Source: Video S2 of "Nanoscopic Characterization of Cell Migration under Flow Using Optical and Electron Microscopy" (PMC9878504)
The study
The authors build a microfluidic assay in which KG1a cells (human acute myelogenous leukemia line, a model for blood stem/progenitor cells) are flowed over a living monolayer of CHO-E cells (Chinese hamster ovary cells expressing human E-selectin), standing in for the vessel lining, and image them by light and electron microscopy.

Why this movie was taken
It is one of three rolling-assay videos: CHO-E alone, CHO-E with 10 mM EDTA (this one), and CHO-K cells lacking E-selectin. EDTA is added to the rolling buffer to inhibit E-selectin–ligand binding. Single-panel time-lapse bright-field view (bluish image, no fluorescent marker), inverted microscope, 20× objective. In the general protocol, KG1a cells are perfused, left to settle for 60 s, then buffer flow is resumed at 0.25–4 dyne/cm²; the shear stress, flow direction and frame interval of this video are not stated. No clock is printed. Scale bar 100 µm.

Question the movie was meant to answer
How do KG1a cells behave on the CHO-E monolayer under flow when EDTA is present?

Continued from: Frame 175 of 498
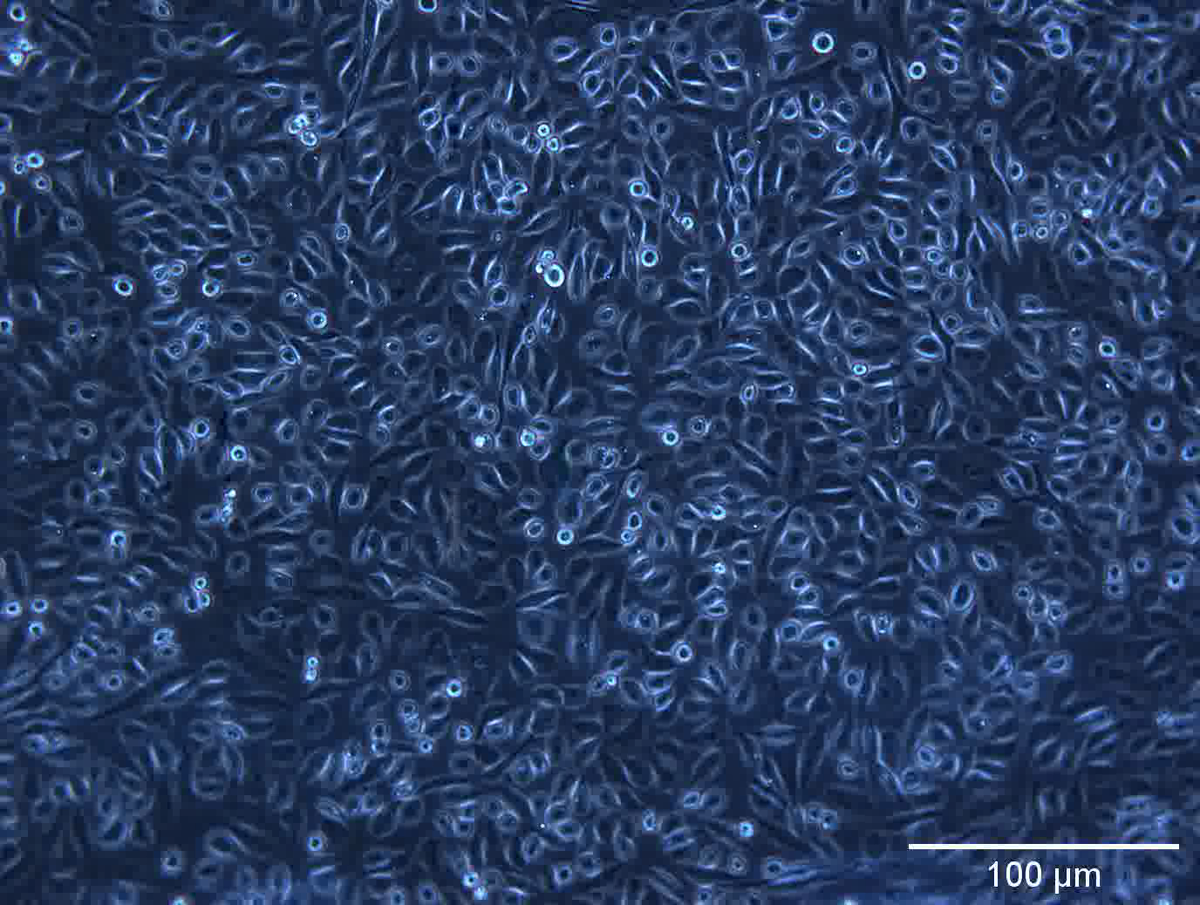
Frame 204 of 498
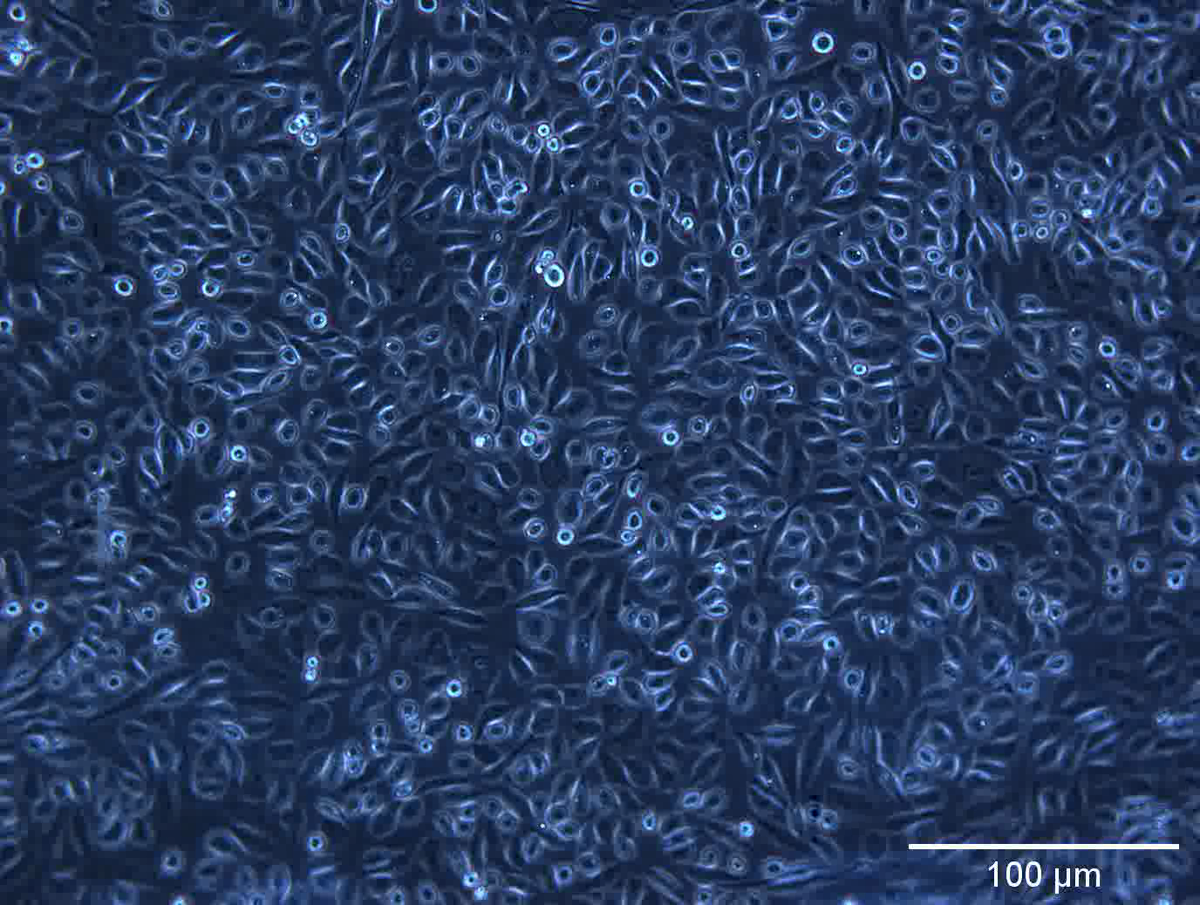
The CHO-E layer again fails to hold a passing cell. The streak that had just appeared left of centre reappears one frame later about 100 µm farther along its line and is then gone, so that cell, probably a KG1a, was not caught.

Only about five more probable KG1a cells cross, at well separated places, so delivery has fallen to a small fraction of its early rate. One near the centre is followed over four frames, in steps of roughly 80-125 µm, and others cross near the left and right edges without slowing. The last leaves a smear about 30 µm long over the left part of the monolayer, beside an anchored round cell. That smear stays fixed for several frames without shortening or advancing. A cell arrested by E-selectin should sharpen into a compact round body, and a roller should shift along the flow axis, so this is most likely compression residue rather than a tether.

The neighbouring round cell does not move, and the spread CHO-E cells keep their shapes. The result still fits Ca²⁺-depleted E-selectin, but so few passages add little new weight.

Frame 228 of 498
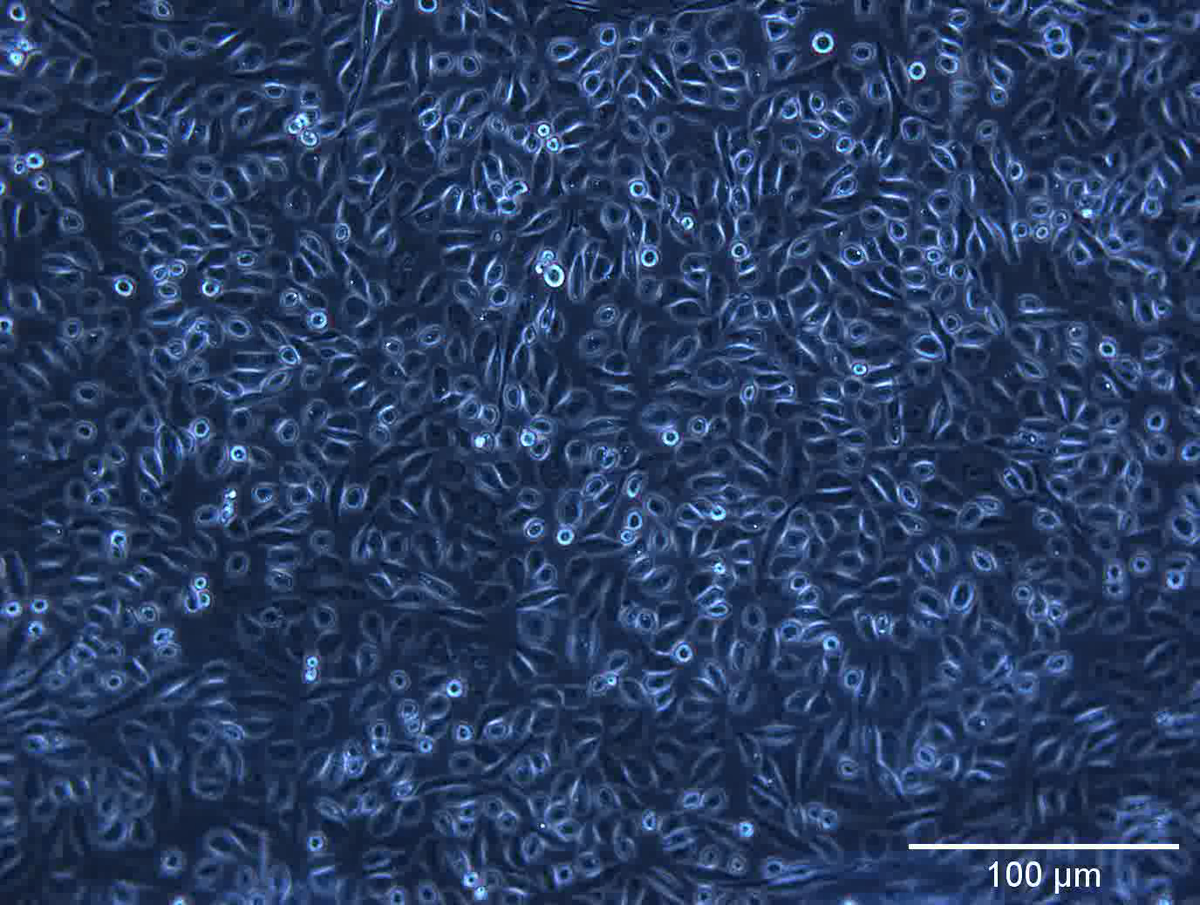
A suspended cell, probably a KG1a, is carried across the CHO-E layer without slowing, and this time it can be followed almost from one side to the other. After a long stretch with no clear passage, it appears as a narrow smear on the left of the monolayer and is seen at four places on the same flow line in four successive frames, with steps of about 76, 115 and 78 µm. A cell gripped by E-selectin should instead take much shorter steps and sharpen into a round body. The long middle step may reflect uneven frame timing, and the unknown frame interval prevents giving a speed.

Another streak has just appeared over the upper right of the layer, so its fate is open. The smear left beside a round cell in my last note has faded in place, supporting compression residue rather than arrest. The CHO-E layer stays attached, and free passage again fits Ca²⁺-depleted E-selectin, though how close the cell came to the surface remains unknown.

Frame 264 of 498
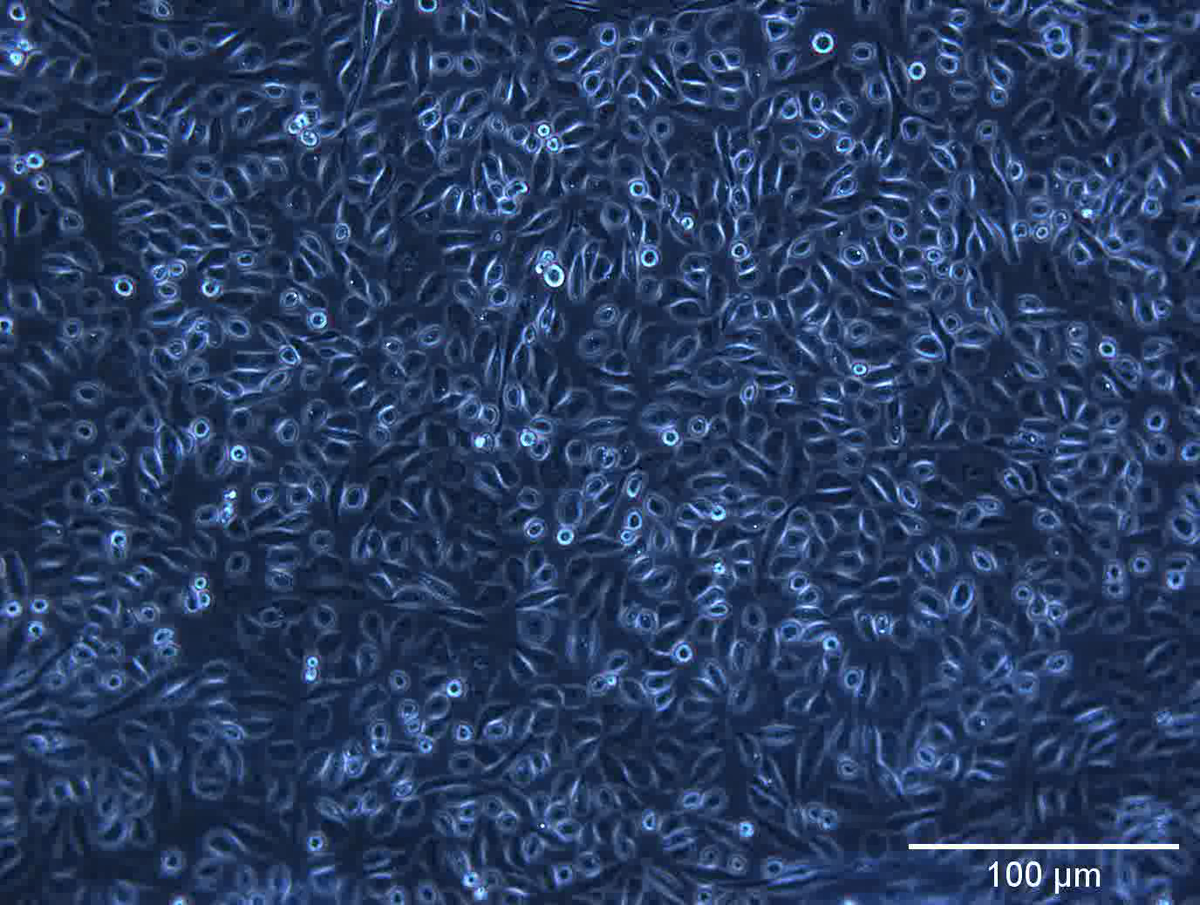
The CHO-E layer lets about eight suspended cells, probably KG1a, pass without visible braking, a brief rise after the last sparse interval. One, left of the central cluster of round cells, is replaced one frame later by a similar smear roughly 70 µm farther along the same flow line. Others cross the left side, the centre and the right edge, most of them followed over two or three frames in steps of about 65-125 µm. E-selectin rolling would instead bring short steps by a round, sharp body. Passages at many separate places, all at a similar pace, strengthen the case that Ca²⁺-depleted E-selectin is not tethering, but cells just beyond bond reach would behave the same way.

The streak left open over the upper right moved nearly 90 µm along its line in the next frame and has gone, so it was not captured. Two more have just appeared over the upper right, their fates open. The anchored round cells and their spread CHO-E neighbours remain in place.

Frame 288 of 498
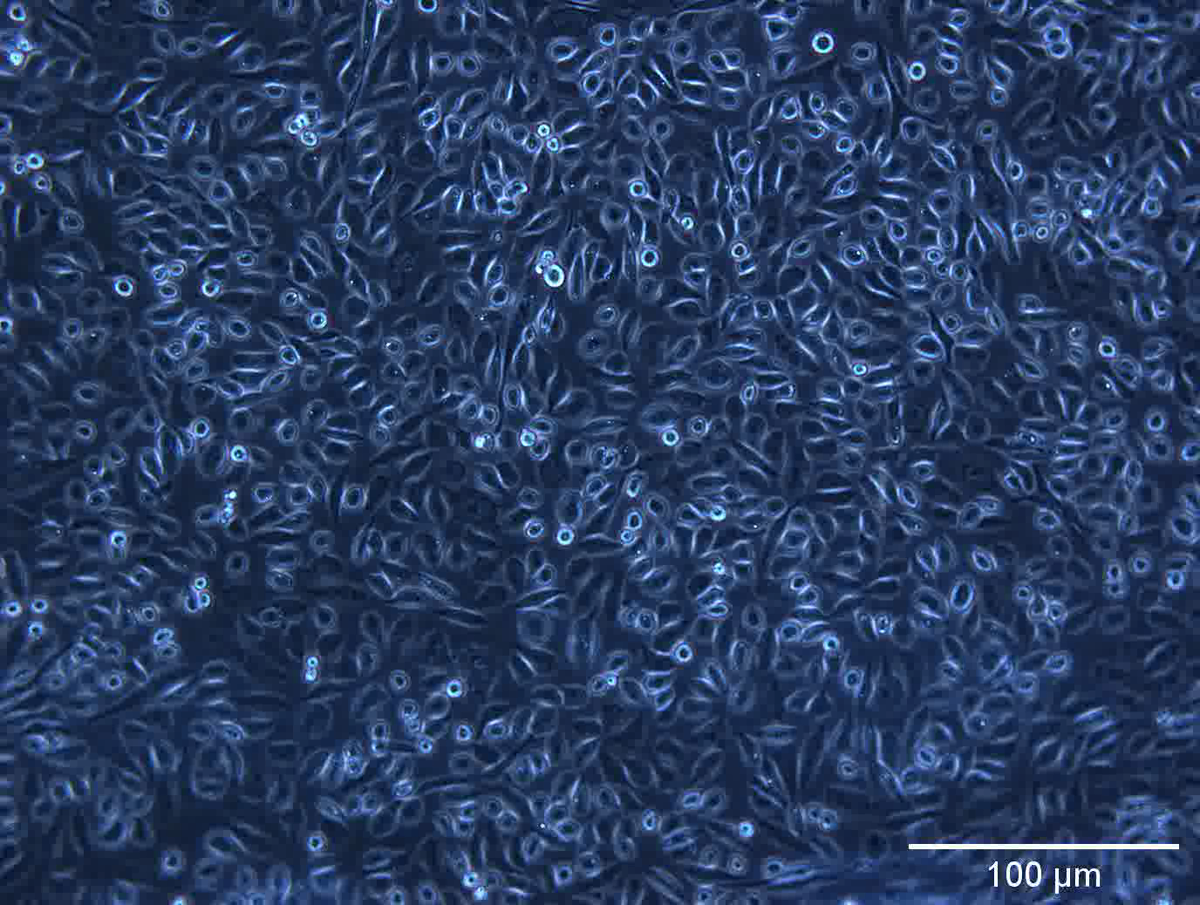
The CHO-E layer holds none of four suspended cells, probably KG1a, that cross it in this interval. The two left open over the upper right travel on down the right side of the monolayer, each seen in four successive frames. Their steps rise and fall together, about 60, 100 and 66 µm for one and 73, 106 and 70 µm for the other. Separate cells would not form and break E-selectin bonds in unison, so this shared rhythm probably comes from the flow or, more likely, from uneven frame timing. Two more then cross, one near the right edge and one right of centre, in steps of about 85-110 µm.

Rolling cells lag behind the stream that delivered them, so any KG1a cell slowed during the earlier, much denser passages could still be creeping along the flow axis now. None is seen, and the round cells keep the same places beside the same neighbours. This fits EDTA preventing tethering rather than merely shortening it.

The spread CHO-E cells neither retract nor round up visibly, so their anchorage still withstands EDTA and flow.

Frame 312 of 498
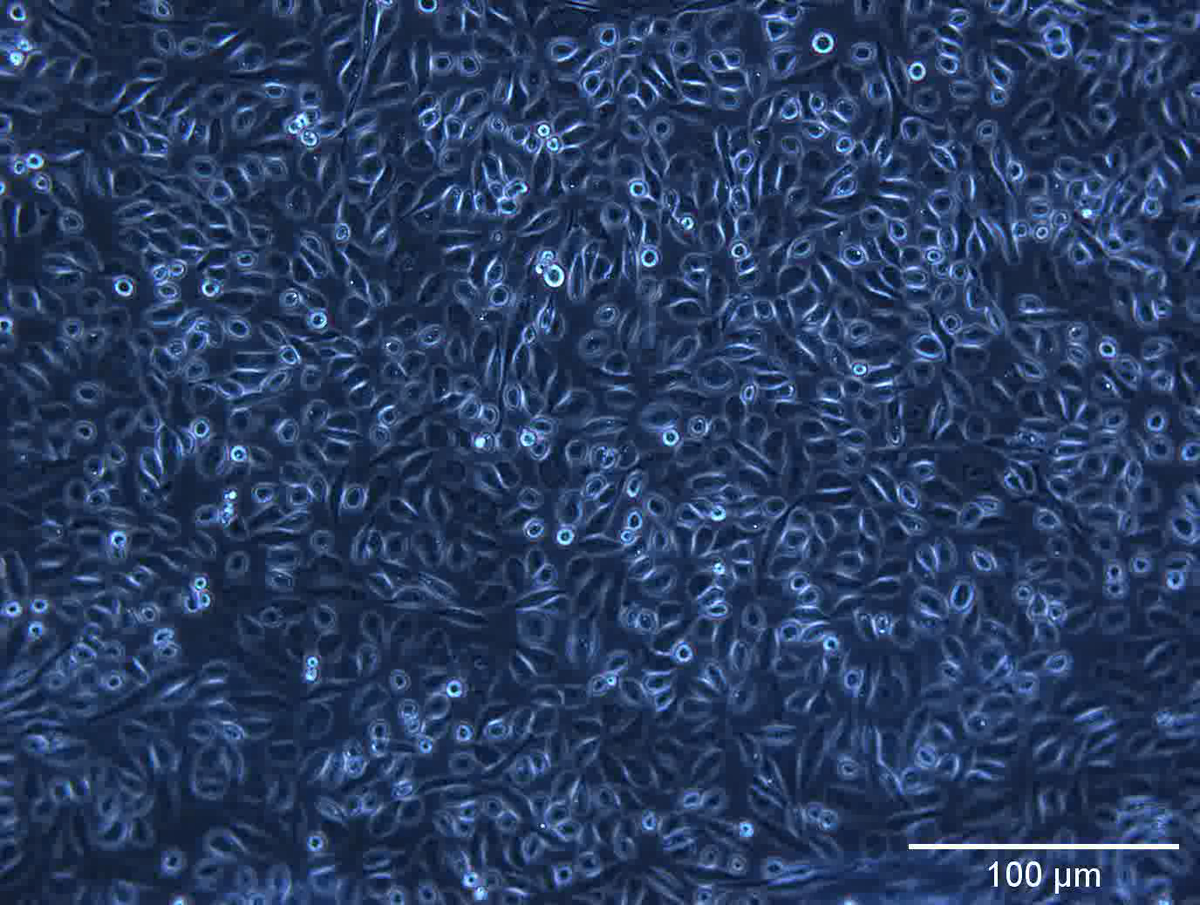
The CHO-E layer shows no clear change, and neither of two suspended cells, probably KG1a, is slowed by it. One crosses the right part of the monolayer, seen at four places in four successive frames in steps of about 65-100 µm. A second enters near the centre two frames before the end and has already moved nearly 90 µm in one frame. The round cells keep their places beside the same neighbours, with no delayed roller creeping along the flow axis. Two passages add only a little to the case for EDTA blocking E-selectin.

The spread CHO-E cells also show no new gaps or retraction. Integrins need divalent cations, which EDTA removes, so prolonged exposure would be expected to loosen the cells. Their continued hold probably means that established matrix contacts come apart more slowly than E-selectin loses its Ca²⁺, although the elapsed time is unknown. The surface for capture is therefore still there, and loss of the layer does not explain the missing rollers.

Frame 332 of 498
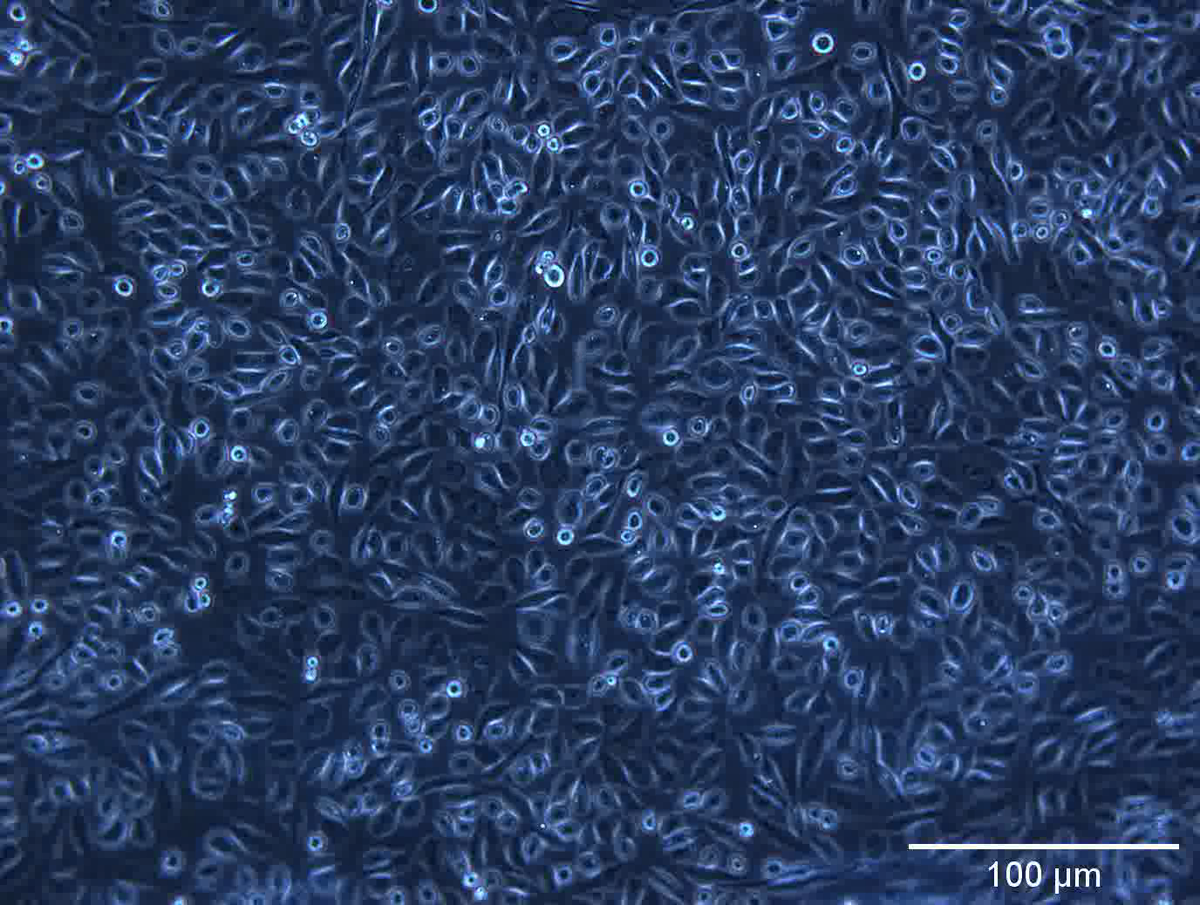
The CHO-E layer lets further suspended cells, probably KG1a, pass without braking them. One crosses left of the middle of the monolayer, seen at five places in five successive frames, in steps of about 65-105 µm. A second, just left of centre, overlaps it in time and advances about 90-100 µm per frame. A cell gripped by E-selectin should drop to short steps at some point along such a path, and neither does, across most of the width of the field. This fits Ca²⁺-depleted E-selectin, but cells travelling just beyond bond reach would match too.

The faint smear from my last note moved about 90 µm on in the next frame and then left, so no capture followed. Another cell has just entered near the centre, having already moved nearly 120 µm in one frame, and the rest of its path is open. The round cells and spread CHO-E neighbours hold position, so the passing cells dislodged nothing visible.

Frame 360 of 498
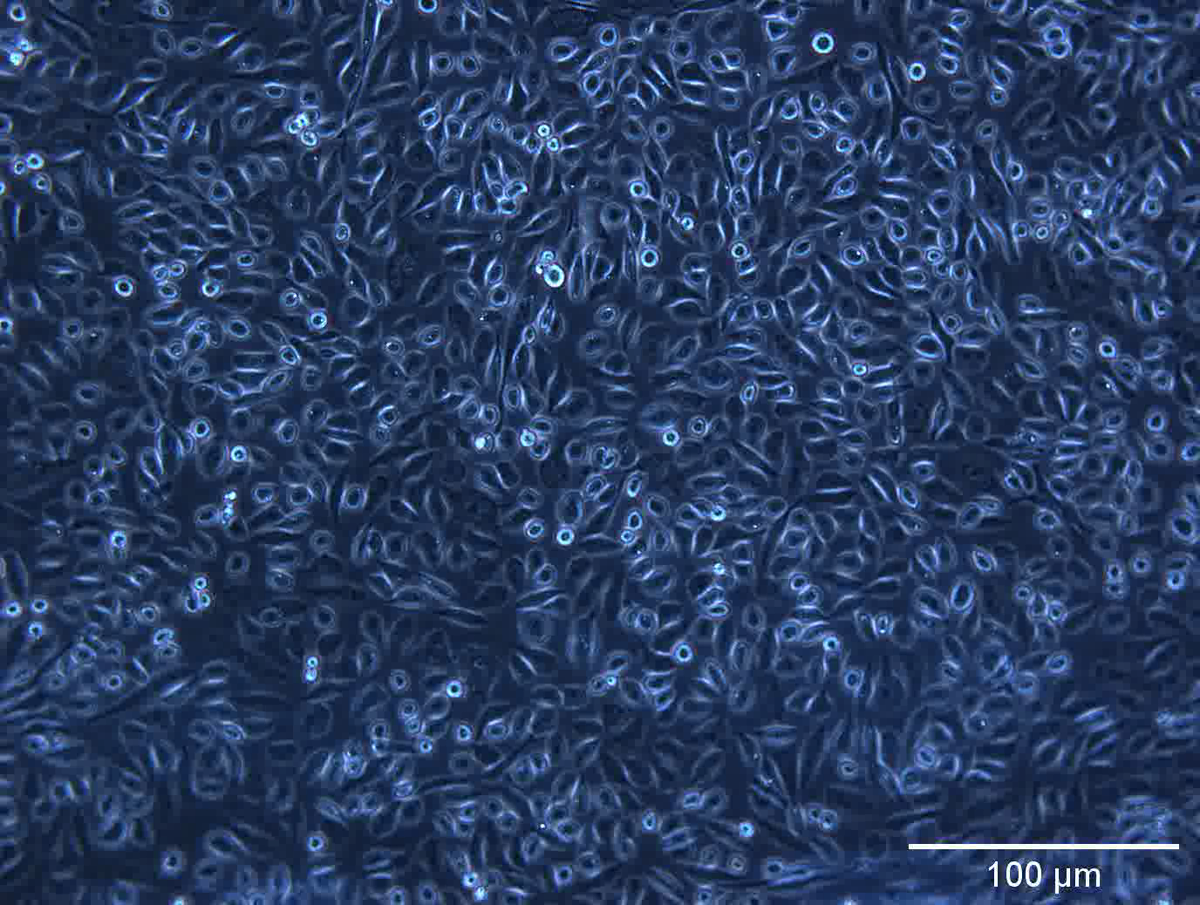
The CHO-E layer has not caught the cell whose fate I left open. It is seen twice more on the same flow line, at steps of about 74 and 72 µm per frame, and then leaves the field. That cell, probably a suspended KG1a, therefore crossed nearly the whole monolayer in four frames without lasting E-selectin bonds, and no round body stays on its path.

After a stretch with no clear passage, another narrow smear about 20 µm long has just appeared close to the bright cluster of round cells above the centre. It lies on nearly the same flow line as the lost one and is a new arrival, but whether it slows is still open. A soft haze beside a round cell below the centre has stayed fixed throughout, which suits compression residue better than a roller.

The round cells and their spread neighbours keep their places, so a CHO-E surface is still available. One more miss fits Ca²⁺-depleted E-selectin, but adds little while its distance from the surface remains unknown.

